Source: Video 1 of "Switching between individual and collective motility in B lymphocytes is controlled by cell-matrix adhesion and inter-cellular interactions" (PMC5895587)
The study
The authors film human B lymphocytes, mainly the EBV-transformed JY B cell line, on flat surfaces coated with collagen IV or fibronectin, and measure attachment, shape change and movement.

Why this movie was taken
It is part of the basic description of single cells at low density, without drugs or chemokine. It is a compilation with title cards. The opening card announces JY cells expressing LifeAct-GFP (labels actin filaments) on collagen IV, recording length 90 min: brightfield in grey, widefield LifeAct in green (actin through the cell body and protrusions), TIRF LifeAct in purple (actin at the contact with the matrix). The text indicates fibronectin is also shown; the order of later sections is unsure. The last frame is brightfield with computer-drawn cell tracks coloured by speed, scale bar 100 µm; its coating is not visible in that frame. Tracking recordings were taken every 5 s for up to 12 h, starting about 2 h after seeding.

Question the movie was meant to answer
How do individual B cells attach, change shape and move on each of the two coatings, and do these differ?

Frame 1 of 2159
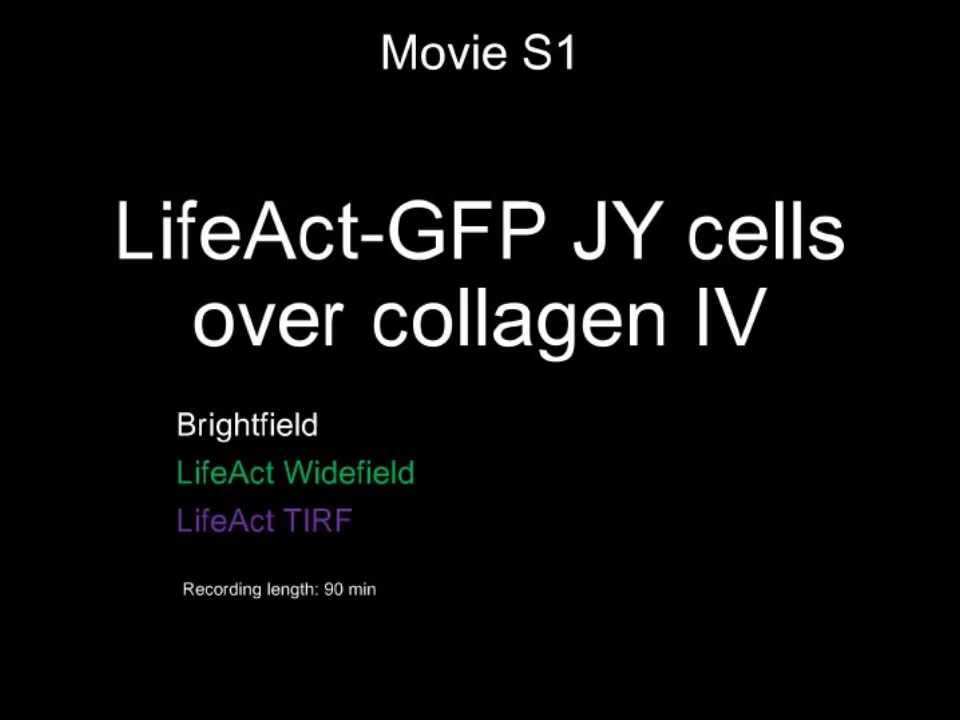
JY cells are human B lymphocytes immortalised by EBV, which keeps them in an activated, blast-like state. A B cell on a matrix coating is known to grip it mainly through β1 integrins: typically α1β1 or α2β1 for collagen IV, a basement-membrane protein, and α4β1 or α5β1 for fibronectin. Which of these JY cells use here is not tested by this movie. Inside the cell, Arp2/3 and formins polymerise actin to push out protrusions, while myosin II contracts the cortex and retracts the rear. In other lymphocytes, net movement depends on the balance between grip, protrusion and contraction: too little grip and the cell slips, too much and it spreads and stalls.

With no drug or chemokine added, the experiment probes what each coating alone supports. LifeAct-GFP binds actin filaments, so widefield reports actin throughout the cell and its protrusions, whereas TIRF reports only actin within roughly 100–200 nm of the coverslip. Comparing them can separate protrusions pressed against collagen IV from those waving free above it.

No cell is in view yet; this card only announces a 90 min recording on collagen IV, so attachment, polarity and motility remain unknown.

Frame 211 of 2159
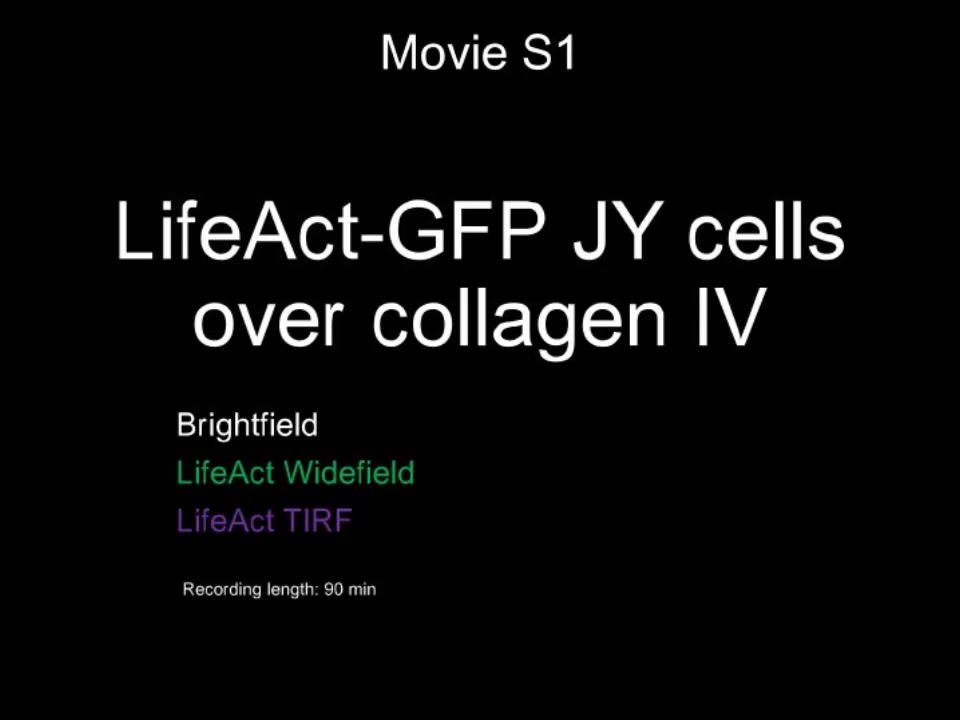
No JY cell has come into view yet: the collagen IV title card is unchanged, so this stretch is the compilation's introduction and not a period in which the cells sat still. It says nothing about whether they grip collagen IV, polarise or move, and the integrin and actin expectations set out earlier remain untested.

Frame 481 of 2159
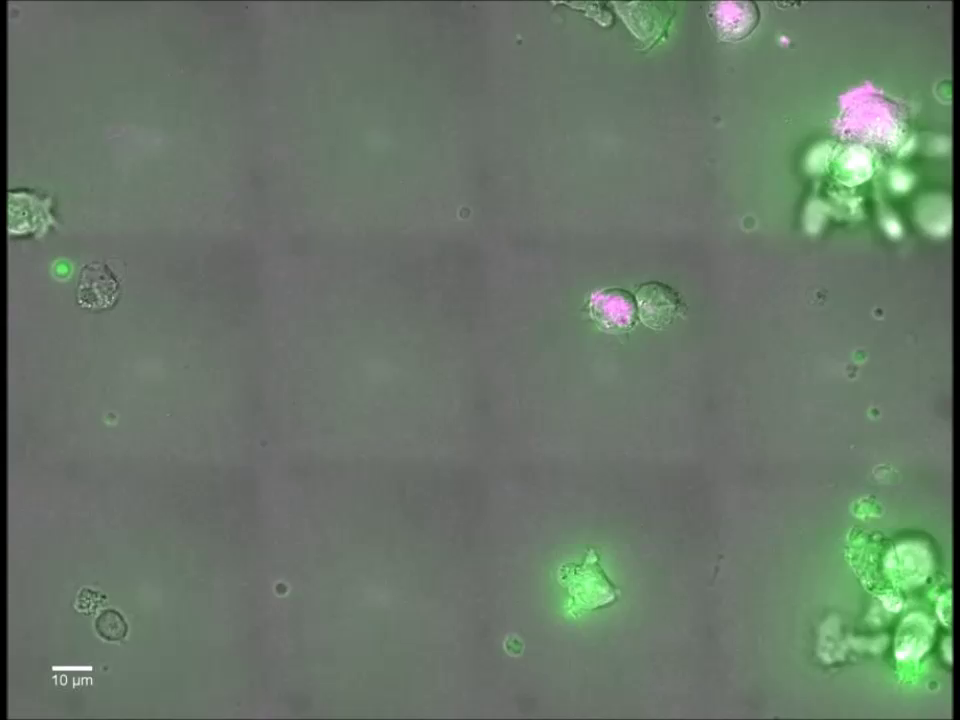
On collagen IV, JY cells both crawl and anchor, so the coating alone supports shape change and displacement without chemokine. Several single cells are polarised, with a ragged, actin-rich edge and sometimes a tapered tail, and enter, cross or leave the field. This fits Arp2/3-driven protrusion with myosin II pulling in the rear, though neither is tested here. Many of these travelling cells show LifeAct in widefield but little or none in TIRF, suggesting sparse actin at the matrix; low expression could also explain it.

Anchored cells behave differently. One keeps a strong TIRF footprint and barely travels, while a neighbour that starts apart makes contact and swings around it. The footprint repeatedly contracts and re-expands, roughly between 40 and 130 µm², so contact is remodelled without release. Beside a granular cell, an unusually large, LifeAct-bright cell, about 35 µm long when extended, throws out and withdraws ragged fronts over a saturated TIRF-positive base. Its rear grip probably holds it back until the footprint dwindles to specks and a clump arrives.

In the clusters, TIRF marks only part of the group while other cells sit out of focus above, held mainly by neighbours. In EBV-transformed B cells, LFA-1–ICAM-1 binding maintains such clumping (PMC5705804). A few granular or round cells with little LifeAct stay put and are probably dead or inactive.

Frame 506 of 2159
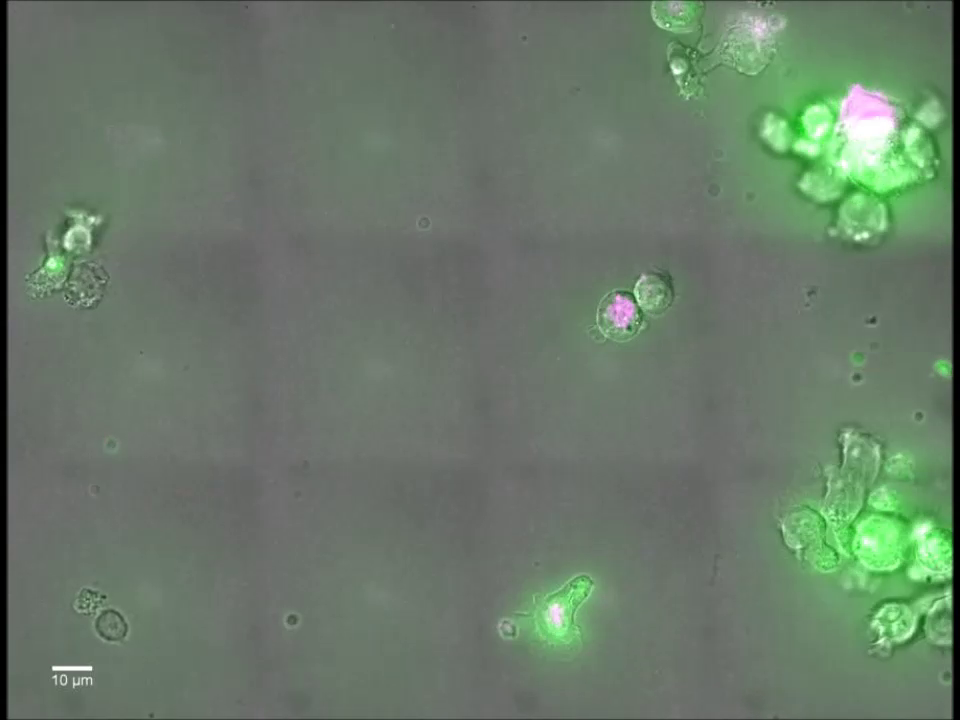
JY cells are making and loosening their grip on collagen IV while constantly reshaping, and vigorous shape change does not by itself carry them far. The isolated cell near the pair cycles through angular, compact and elongated forms with little net displacement and no TIRF signal. Late in the interval it gains a small LifeAct patch under its body, while its long arm stays TIRF-dark and is probably raised or only weakly attached. Because this cell was already bright in widefield, low expression cannot explain its earlier lack of TIRF, which favours scarce actin at the matrix.

In the pair, the anchored cell's footprint contracts to a compact central patch, with thin protrusions beyond it, as its partner pivots around it without separating. The large cluster likewise rearranges around one persistently TIRF-positive cell.

Cell–cell contact also appears to hold crawlers: one polarised cell reaches the inert granular cell and stays, and cells at the upper edge remain linked by thin tethers.

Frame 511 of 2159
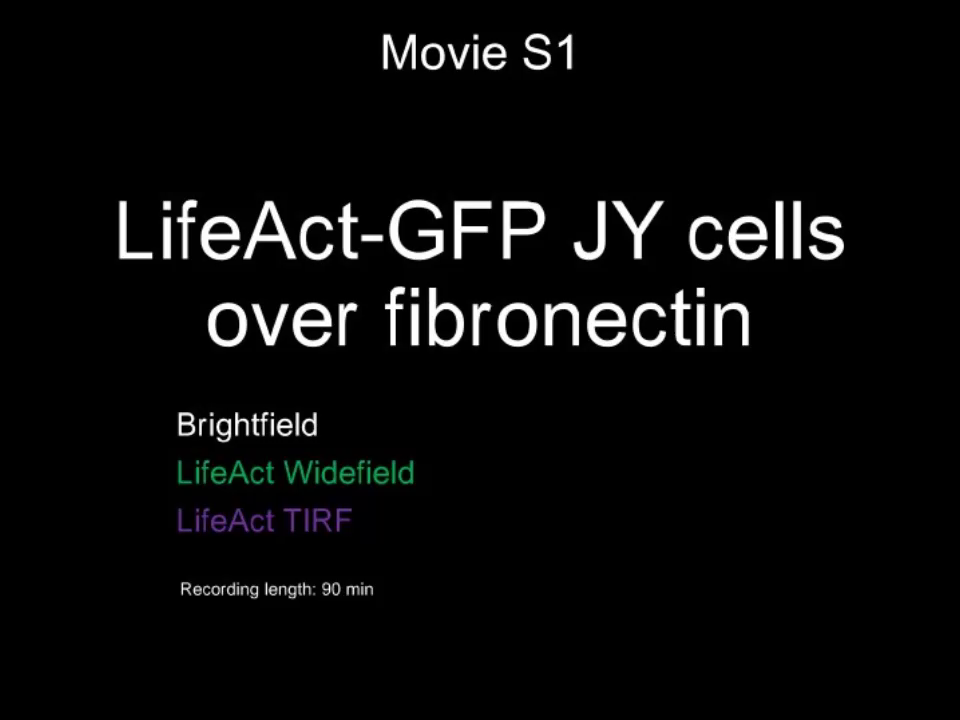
Up to the last collagen IV view, JY cells keep a small, stable grip while their free edges go on remodelling. The isolated cell holds its LifeAct TIRF patch under the body as it withdraws the thin process that reached a small neighbouring particle and builds a ragged fringe at the end opposite its arm. Local actin assembly and retraction are probably proceeding around one anchored zone. The pair stays joined over its compact footprint, and the upper cluster also keeps its TIRF-positive contact while cells rearrange. The sudden square of TIRF signal is a whole image tile flaring, not new adhesion.

The compilation now turns to fibronectin, in a separate recording with no cells yet visible. In other lymphocytes, α5β1 binds fibronectin's RGD site and α4β1 its CS1 region, so grip could differ from that on collagen IV. Broader TIRF footprints with less travel would suggest stronger anchorage; the card cannot tell us.

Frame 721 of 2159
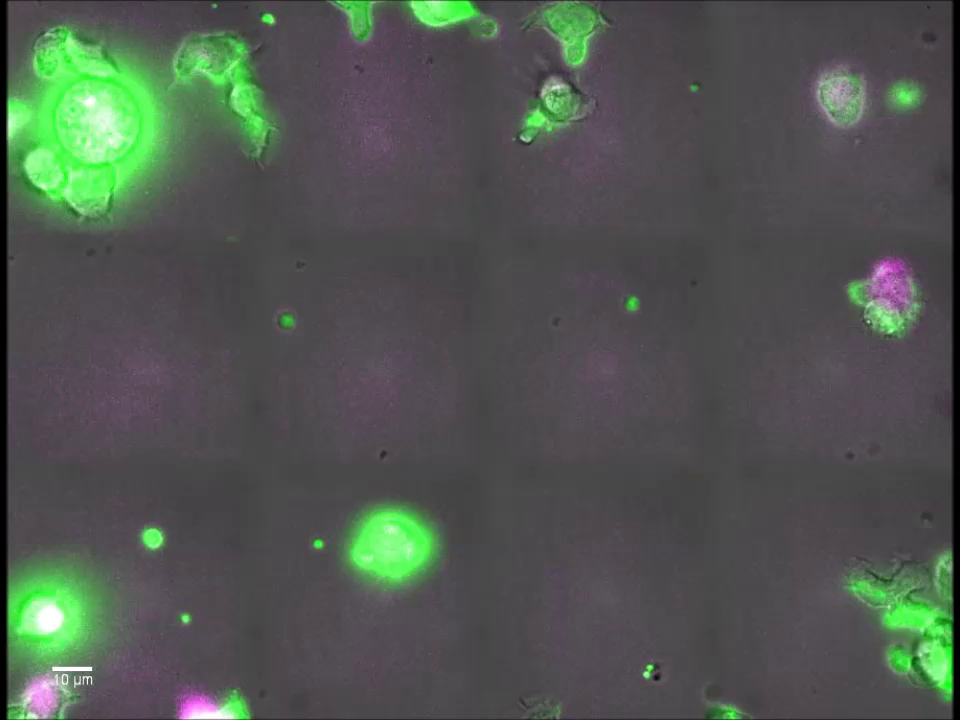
On fibronectin, JY cells also polarise and form actin-based protrusions without chemokine, and LifeAct is again patchy at the matrix. Several cells have ragged, ruffled edges or a blunt projection, and elongated cells lie in contact in a chain beside a cluster. This is only the first view of cells here, so it shows shape but not speed, direction or how attachment formed.

In a small group at the right, TIRF marks only one side while the rest is widefield-positive, so close actin contact is local; cells at the lower edge also have TIRF signal. Two very bright, rounded cells, about 20 µm across, show no clear TIRF footprint. Low expression cannot explain that, so they are probably weakly spread or raised, one perhaps supported by the smaller cells around it. Their size could reflect approaching division or abnormal growth, and heavy LifeAct expression can itself disturb actin.

So far, nothing supports broader footprints than on collagen IV.

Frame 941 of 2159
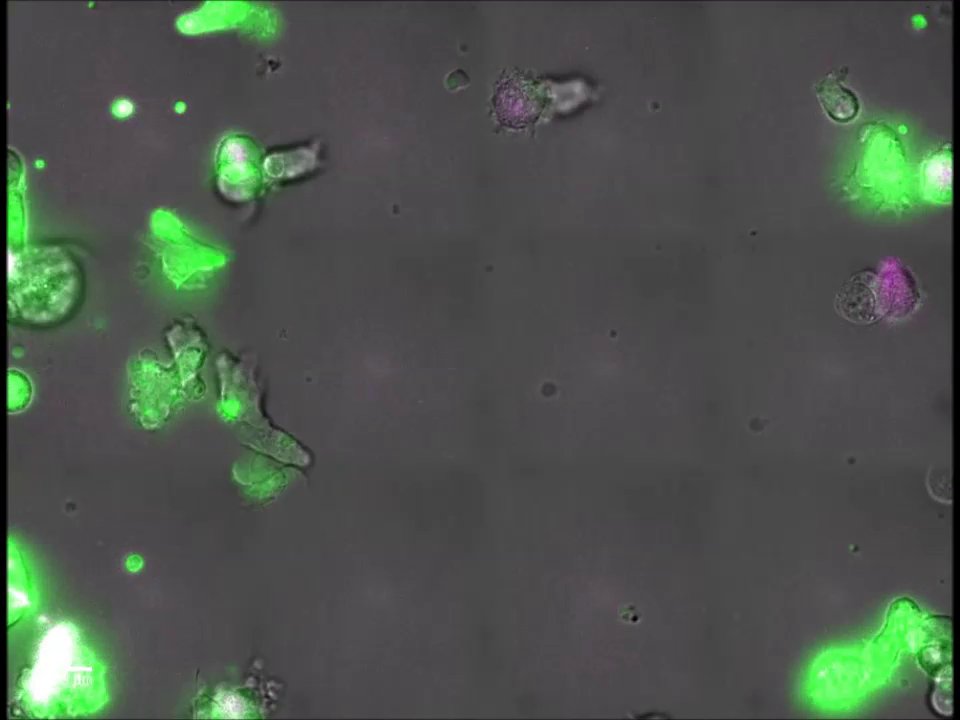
On fibronectin, JY cells make and lose local grip while crawling, and close contact can accompany either travel or anchorage. An elongated cell leaves the left cluster and crawls about 70 µm in roughly 17 min, near 4 µm/min. Its LifeAct TIRF patch comes and goes, moves along the body and then sits in the broad front with a narrow tail behind. This suggests repeated actin-coupled adhesion at the front with rear retraction, and contrasts with the mostly TIRF-dark crawlers on collagen IV. The patch then disappears and the body rises out of focus, still held by its knobbed tail, so losing grip can end a run.

Travel does not require a large patch here either: a bright cell enters from the lower edge behind a broad ragged front, TIRF-dark, and crawls to the rounded cell in the lower centre. The two stay in contact and move off together. That rounded cell had shown only brief small TIRF spots; it stretches into a two-lobed form about 30 µm long, then contracts back into one body, which argues against the imminent division I suggested.

In the right-hand pair, one cell keeps its footprint in place while its partner extends, rounds up and shifts around it. The giant cell stays round and shifts position, perhaps moved by its neighbours. Footprints remain compact, so broader spreading on fibronectin is still unsupported; saturated flashes in the cluster cannot be read as adhesion.

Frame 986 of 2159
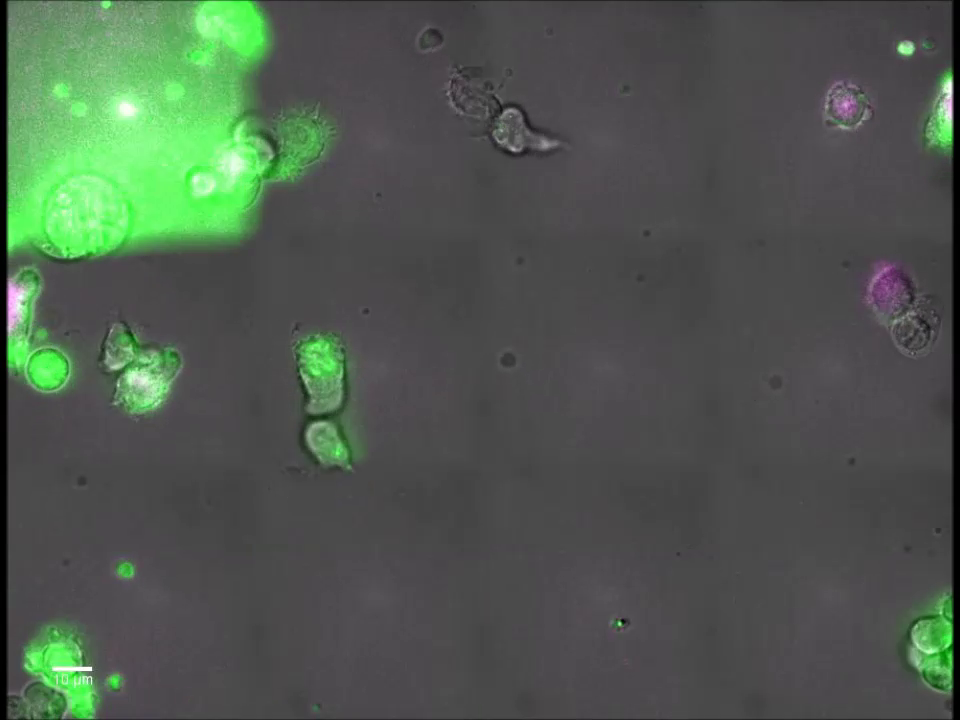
On fibronectin, JY cells repeatedly build and dismantle close actin contacts, and whole small groups can change grip without breaking apart. The compact left-hand group builds a strong TIRF-LifeAct footprint, holds it through several views while processes swing around it, then largely loses it but stays together. In the upper pair, the ragged cell's central footprint fades, leaving a weak fringe at its advancing edge as the pair shifts about 10 µm. Its partner, often out of focus and probably riding above the matrix, puts down a LifeAct-rich tip, lifts it again and ends with a tapered tail. Adhesion turnover with myosin contraction probably frees such cells, though lifting off would look similar and bleaching may contribute to slow losses.

Grip also appears without travel: the isolated cell at the upper right rounds up and regains a fluctuating central footprint. The right-hand pair repeats the anchor-and-pivot pattern, the partner swinging around a persistently TIRF-positive cell. The elongated chain cell shows a brief patch at its free end, yet advances little.

The giant cell jumps about 16 µm within roughly a minute while still round, with another cell at its side and before a saturated neighbour covers it. So fast a shift without a front favours passive displacement, by neighbours or fluid. The saturated neighbour stays TIRF-bright over several views, so real contact there is plausible, but its extent cannot be measured.

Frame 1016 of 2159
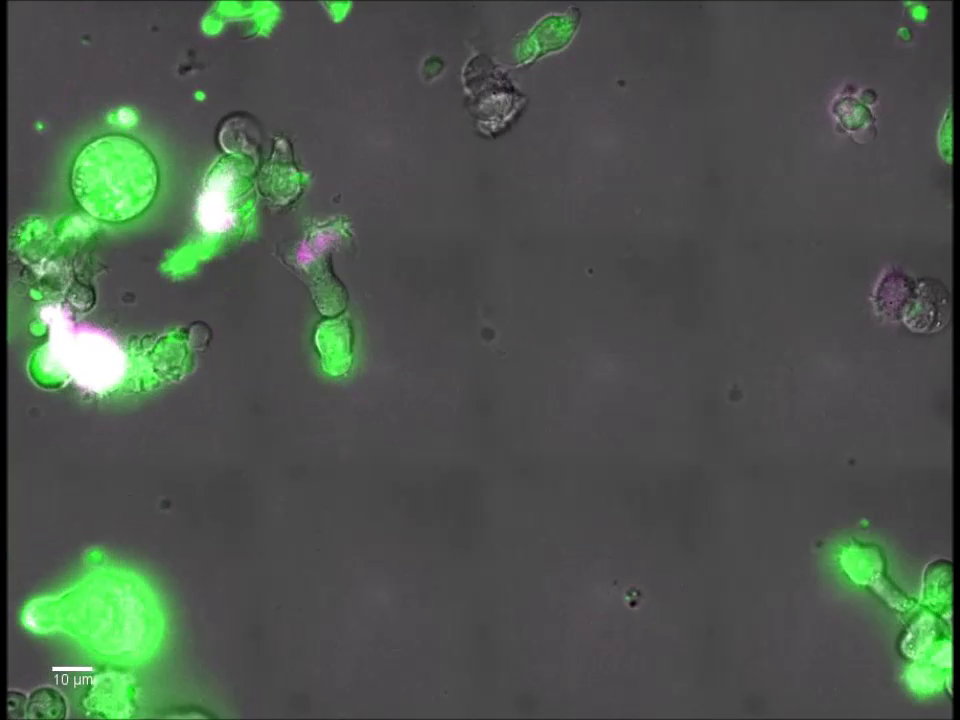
On fibronectin, a JY cell now pulls itself forward from a gripping front with a partner in tow. In the central two-cell chain, the upper cell gains a LifeAct TIRF patch at its leading end and keeps it as the chain advances about 25 µm in 10 min. For much of this advance the follower is blurred and dim, apparently lifted off the matrix, and only later comes back into focus. This is the clearest case of front adhesion accompanying travel; probably actin flow pulls on integrins there while cell–cell contact carries the follower. The front finally fans out while its patch shrinks and splits.

Grouping is reversible: in the compact left group, one cell extends a long process and leaves for the cluster at the edge, so loss of grip there did precede separation. The cells left behind become covered in round blebs as a saturated cell moves in beside them. At the lower right, a cell body moves out on a stalk still held by its cluster.

The isolated upper-right cell also largely loses its footprint and blebs. Blebbing at both sites suggests cortical contraction with weakened membrane–cortex attachment, or early damage, possibly from light. A second oversized cell enters below, actively pear-shaped but TIRF-dark, so large size alone does not prevent shape change.

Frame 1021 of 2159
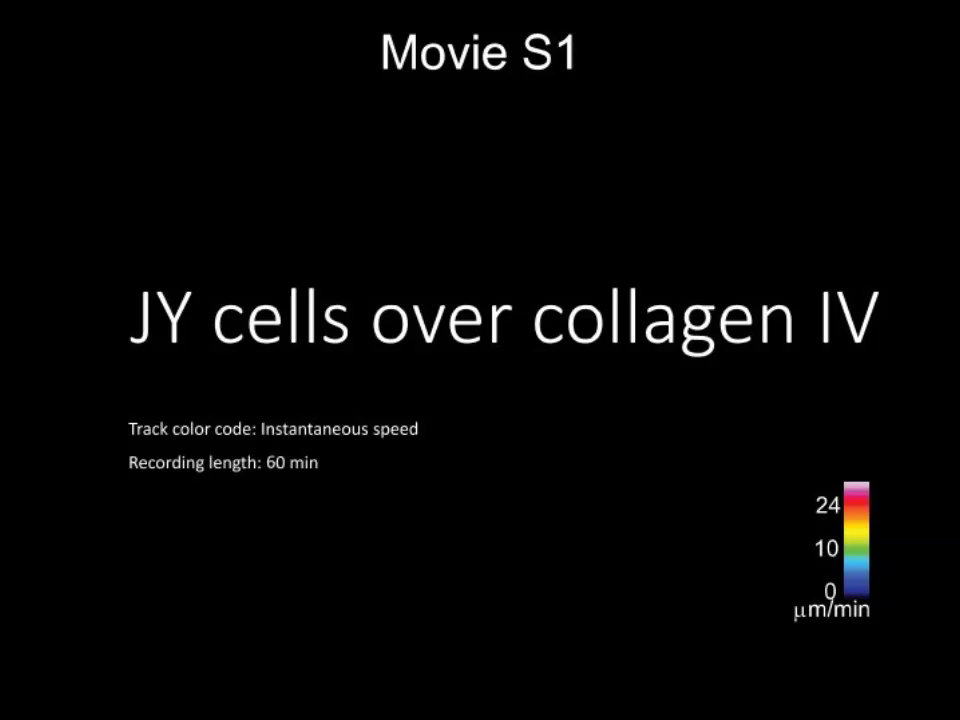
The fibronectin cells leave the record still gripping through compact, local LifeAct footprints; no broader spreading than on collagen IV ever appeared. The compilation now turns to a separate 60 min tracking recording on collagen IV, and no cells are visible yet, so their behaviour there is unknown.

Tracking asks what those cycles of grip and release add up to: how fast JY cells go, and whether they move steadily or in bursts. The speed scale runs past 24 µm/min, a range that fits amoeboid lymphocytes, which in other work commonly crawl at several to about 15 µm/min; integrin-anchored fibroblasts usually stay below 1 µm/min. The scale itself does not show that these cells reach its top.

Instantaneous speed is not net travel: a cell pivoting around an anchored partner, or reshaping in place, can score briefly high. Long, sustained tracks would indicate true crawling, whereas tight tangles would fit tethered cells.

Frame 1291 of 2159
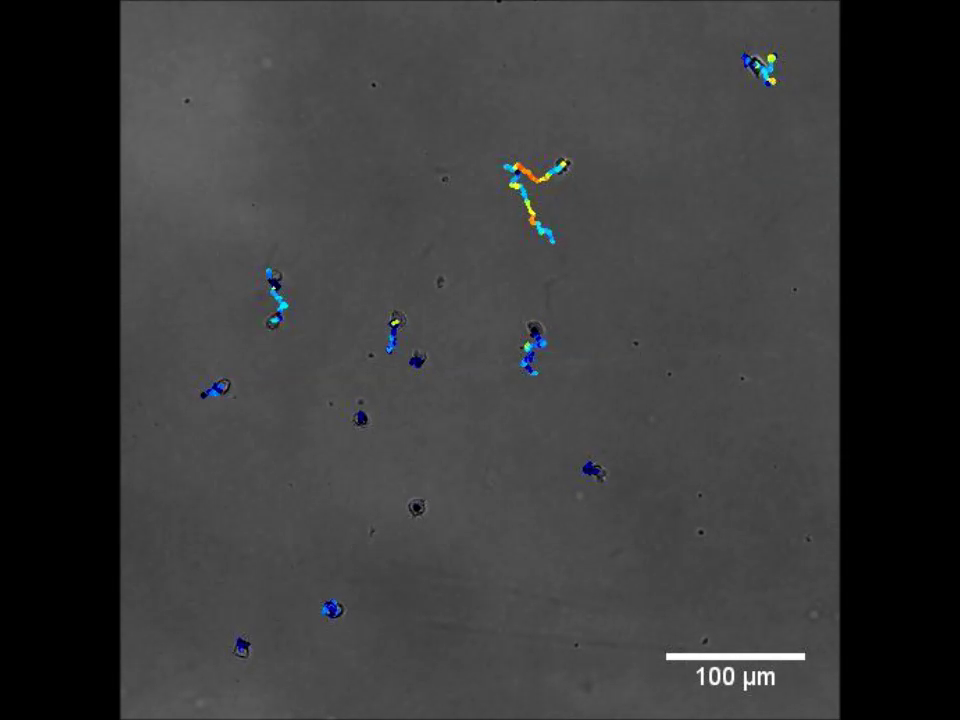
Individual JY cells on collagen IV behave very differently from one another: one crawls far in bursts, several advance a few tens of micrometres, and the rest reshape almost in place. The fastest covers well over 100 µm of path, alternating stretches near 15–20 µm/min with slower ones around 5. It slows, turns sharply, then accelerates, ending only about 60 µm from its start. In other leukocytes, such slowing and turning often reflects loss of one front and assembly of another, probably also the case here.

Cells head in different directions while small particles stay put, so drift cannot explain these tracks; with no chemokine, steering is probably internal. Slow cells leave tight knots, and the upper-right cell shows brief speed peaks within a small area, fitting protrusion and contraction that shift the body without sustained polarity. On the left, one cell moves away while another body stays behind, probably a neighbour it was touching. Brightfield cannot tell whether the stationary cells are firmly anchored or simply unpolarised.

